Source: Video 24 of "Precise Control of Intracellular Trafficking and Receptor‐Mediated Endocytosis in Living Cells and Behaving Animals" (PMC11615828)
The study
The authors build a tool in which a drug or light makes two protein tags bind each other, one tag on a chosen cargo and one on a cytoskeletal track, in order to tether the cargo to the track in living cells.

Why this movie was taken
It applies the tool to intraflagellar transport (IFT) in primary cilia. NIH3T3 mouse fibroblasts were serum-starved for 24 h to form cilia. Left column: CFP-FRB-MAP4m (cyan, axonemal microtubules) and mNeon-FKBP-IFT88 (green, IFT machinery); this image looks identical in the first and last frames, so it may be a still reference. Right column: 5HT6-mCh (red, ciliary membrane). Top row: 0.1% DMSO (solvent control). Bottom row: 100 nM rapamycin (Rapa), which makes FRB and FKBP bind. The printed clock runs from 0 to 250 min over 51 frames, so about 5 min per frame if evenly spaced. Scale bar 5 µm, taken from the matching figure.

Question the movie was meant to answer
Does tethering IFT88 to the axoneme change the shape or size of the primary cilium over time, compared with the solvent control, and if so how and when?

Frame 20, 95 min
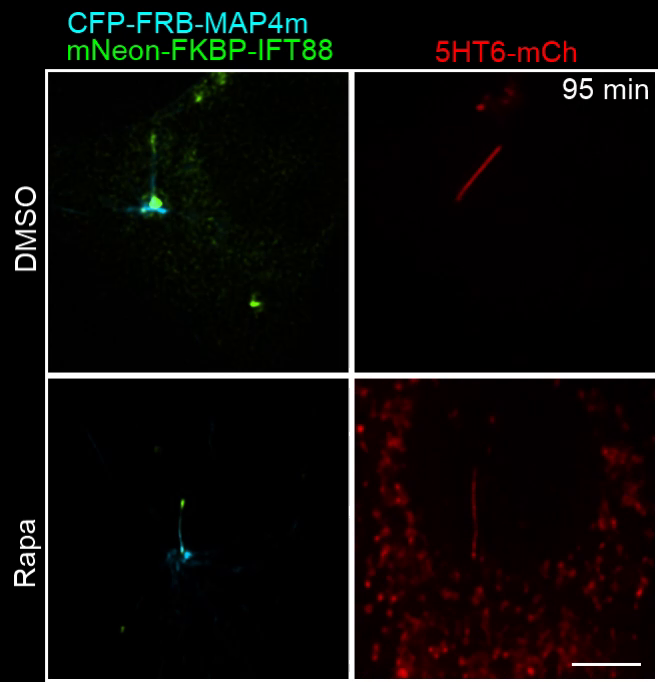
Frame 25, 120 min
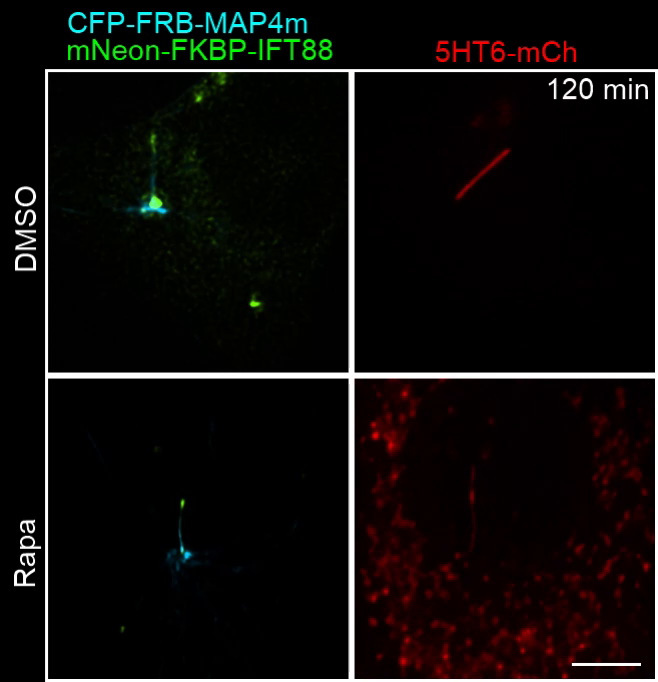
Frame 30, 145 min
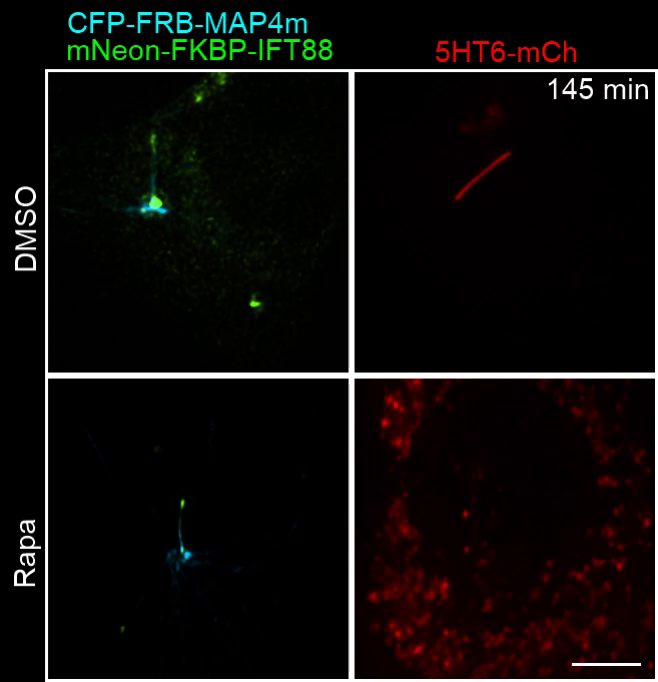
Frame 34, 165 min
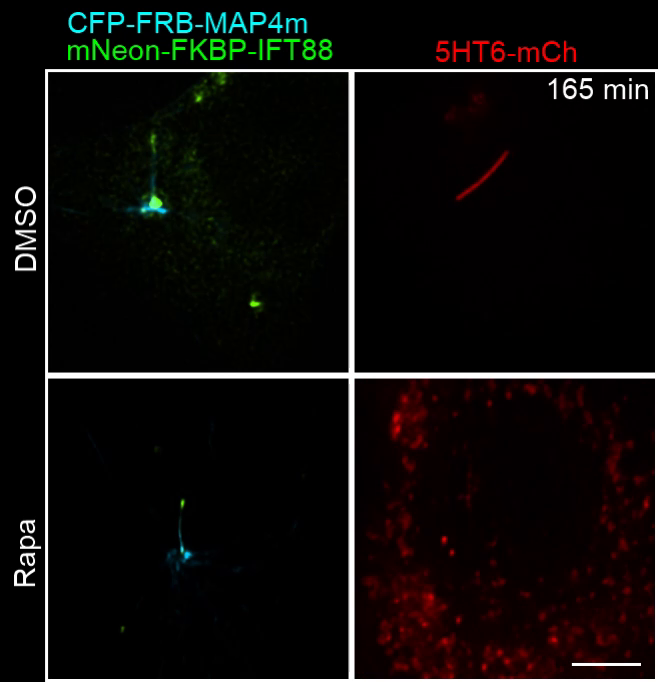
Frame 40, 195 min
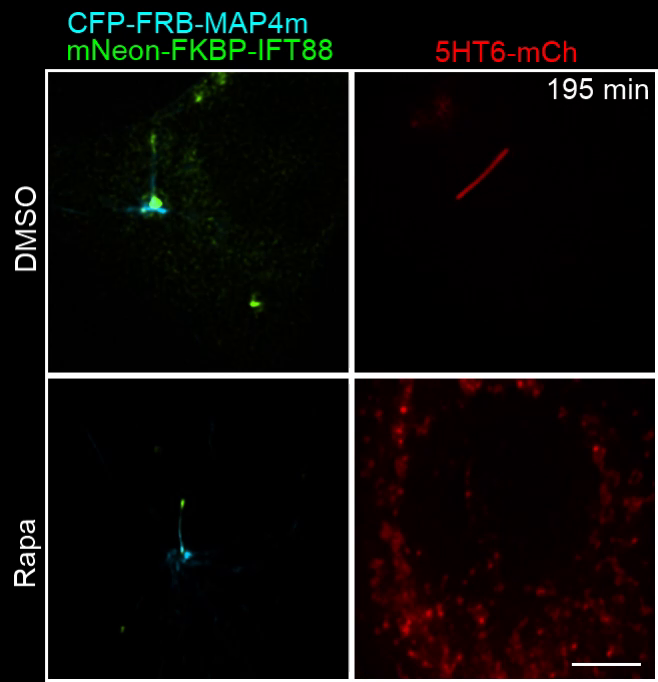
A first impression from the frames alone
Receptor condenses into foci on the cilium that later leave its outline as the proximal shaft fades. The frames show a diffuse bright stretch at 105-115 min becoming a compact spot by 120 min, sliding toward the base by 140 min and separating laterally by 145 min, with the basal focus leaving as well. Cilia are known to shed receptor-bearing membrane in other systems. Lateral exit from the shaft, rather than from the tip, would be unusual if real. Vesicles crossing above or below the cilium remain a strong alternative, because the view is a projection or a single plane.

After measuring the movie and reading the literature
Receptor bead forms mid-cilium, then departs sideways
In the one drug-treated cell filmed, receptor signal on a fading cilium sharpens into a bead partway along it, and the bead then moves about a micron towards the base and off to one side while a faint cilium stays in place.

This rests on one treated and one control cilium, and the decisive tests (depth, a second membrane marker, pulse-labelled receptor) cannot be run on this movie. Co-movement of bead and shaft, which would have argued for attachment, is explained by jitter of the whole field.

When IFT88 is locked to the axoneme, this cilium thins, lengthens and fades over about three hours. The first reader saw the receptor signal gather into spots that then leave. For the mid-shaft spot the pixels agree. From about 75 min the shaft has a brighter middle and base with a dim stretch between. Between 95 and 130 min the middle sharpens, contrast rising from 1.4 to 5.6; the control never exceeds 1.28 in 51 frames. Much of that rise is the surroundings fading: the bead gains only about a third. At 130-140 min it moves 1.2 µm toward the base, then steps 1.7, 3.7, 8.4 and 12 pixels off axis. A faint shaft is still visible beside and below it, which favours sideways exit over release from a broken end.

Was it ever part of the cilium? For: it grew from a maximum already on the shaft, nothing was seen arriving, and mid-shaft signal did not step up as it formed. Against: the cell is full of receptor vesicles, some at the cytoplasmic fringe linger about 15 min, the bead sharpens after leaving, and automatic linking at 130-135 min chose a dimmer neighbour, although brightness favours the bead's reported path. A vesicle at another depth stays at about 30%. The bead drifts with the basal punctum toward the perinuclear cluster, so uptake or surface attachment is as plausible as shedding. The basal punctum's origin is uncertain because similar puncta lie beside the hook.

Figure 4d appears to show the same cilium with the bead at 120 min and two side puncta at 155 min, and the 4e legend excludes detached components from length. The passages read do not describe how they detach. The nearest opened paper, a review, already lists release alongside the axoneme, and mobile bulbs on living cilia are known; transport defects drive shedding from tip or base. What remains is one live sequence of mid-shaft beading and apparent sideways exit after acute IFT arrest. Cause and mechanism are untested. Re-imaging several cilia in fast volumes, with live IFT88, would settle whether it repeats.

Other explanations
1. Vesicle above or below the cilium that overlaps and moves on: about 30%. For: many receptor vesicles nearby, lingering fringe puncta, parallel motion of the basal punctum, sharper after exit, co-movement explained by jitter, ambiguous f27-28 link. Against: gradual emergence from a maximum already on the shaft, no lateral approach, no signal step up, on-axis for six frames.

2. Release from the broken end of a distal fragment: about 8%. For: the traced shaft ends at y 513 beside the bead at f28. Against: faint shaft continues below it at f28-31.

3. The two foci are ends of one collapsing segment: under 5%. For: their distance falls from 53 to 15 px. Against: no signal above background between them at f28-32; the higher values at f33-34 may be spill from the close spots.

4. Focus, display or deconvolution artefact alone: under 5%. It may sharpen the bead but does not carry it sideways over several frames.

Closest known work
Nearest opened: PMC9438925, review of ciliary vesicles. It lists release at the tip (including NIH3T3 with 5HT6, Phua 2017), alongside the axoneme (Trypanosoma; Rds mouse and kidney cell lines, by EM/ET for primary cilia) and at the base. Same: release along the side. Left as new: one live sequence of a receptor bead forming mid-shaft and leaving sideways after acute IFT arrest.

PMC7435257 (opened): bulbs move along living cilia and are released by fluid flow. Same: mobile bead that can leave. Differs: shear; no IFT arrest.

PMC8492061 (opened): C. elegans trafficking mutants accumulate cargo and shed it from tip or base. Differs: sites, organism, chronic mutants.

PMC11724091 (opened): BBSome-null MEFs gather GPR161 in tip foci before shedding. Differs: tip, BBSome loss.

PMC6699714 (opened): whole-cilium shedding, some distal detachment. Differs: no mid-shaft bead in passages read.

PMC6347608 (opened): tubules from the ciliary pocket, but SMO was not detected in them.

Not opened: PMC4362204, Phua 2017, Nager 2017 (known here through the review or an abstract).

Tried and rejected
- Co-movement as proof of attachment: r 0.96, but the whole field moves likewise (r 0.88 and 0.85). Rejected. The residual correlation (0.86) is not used, since both residuals share the error of one integer field estimate.
- Drop in mid-shaft signal on exit as proof of loss from the cilium: rejected, an overlapping vesicle would give it too.
- Conservation of receptor signal: rejected, display looks normalised.
- Tether between the foci: none seen at f28-32.
- "No free punctum dwells": true only for the dark field above y 545; false for the fringe.
- Tracks of the two puncta past f34: identities can swap.
- Length trace after f28 and the f4 contrast in a check (window runs past the tip): not used.

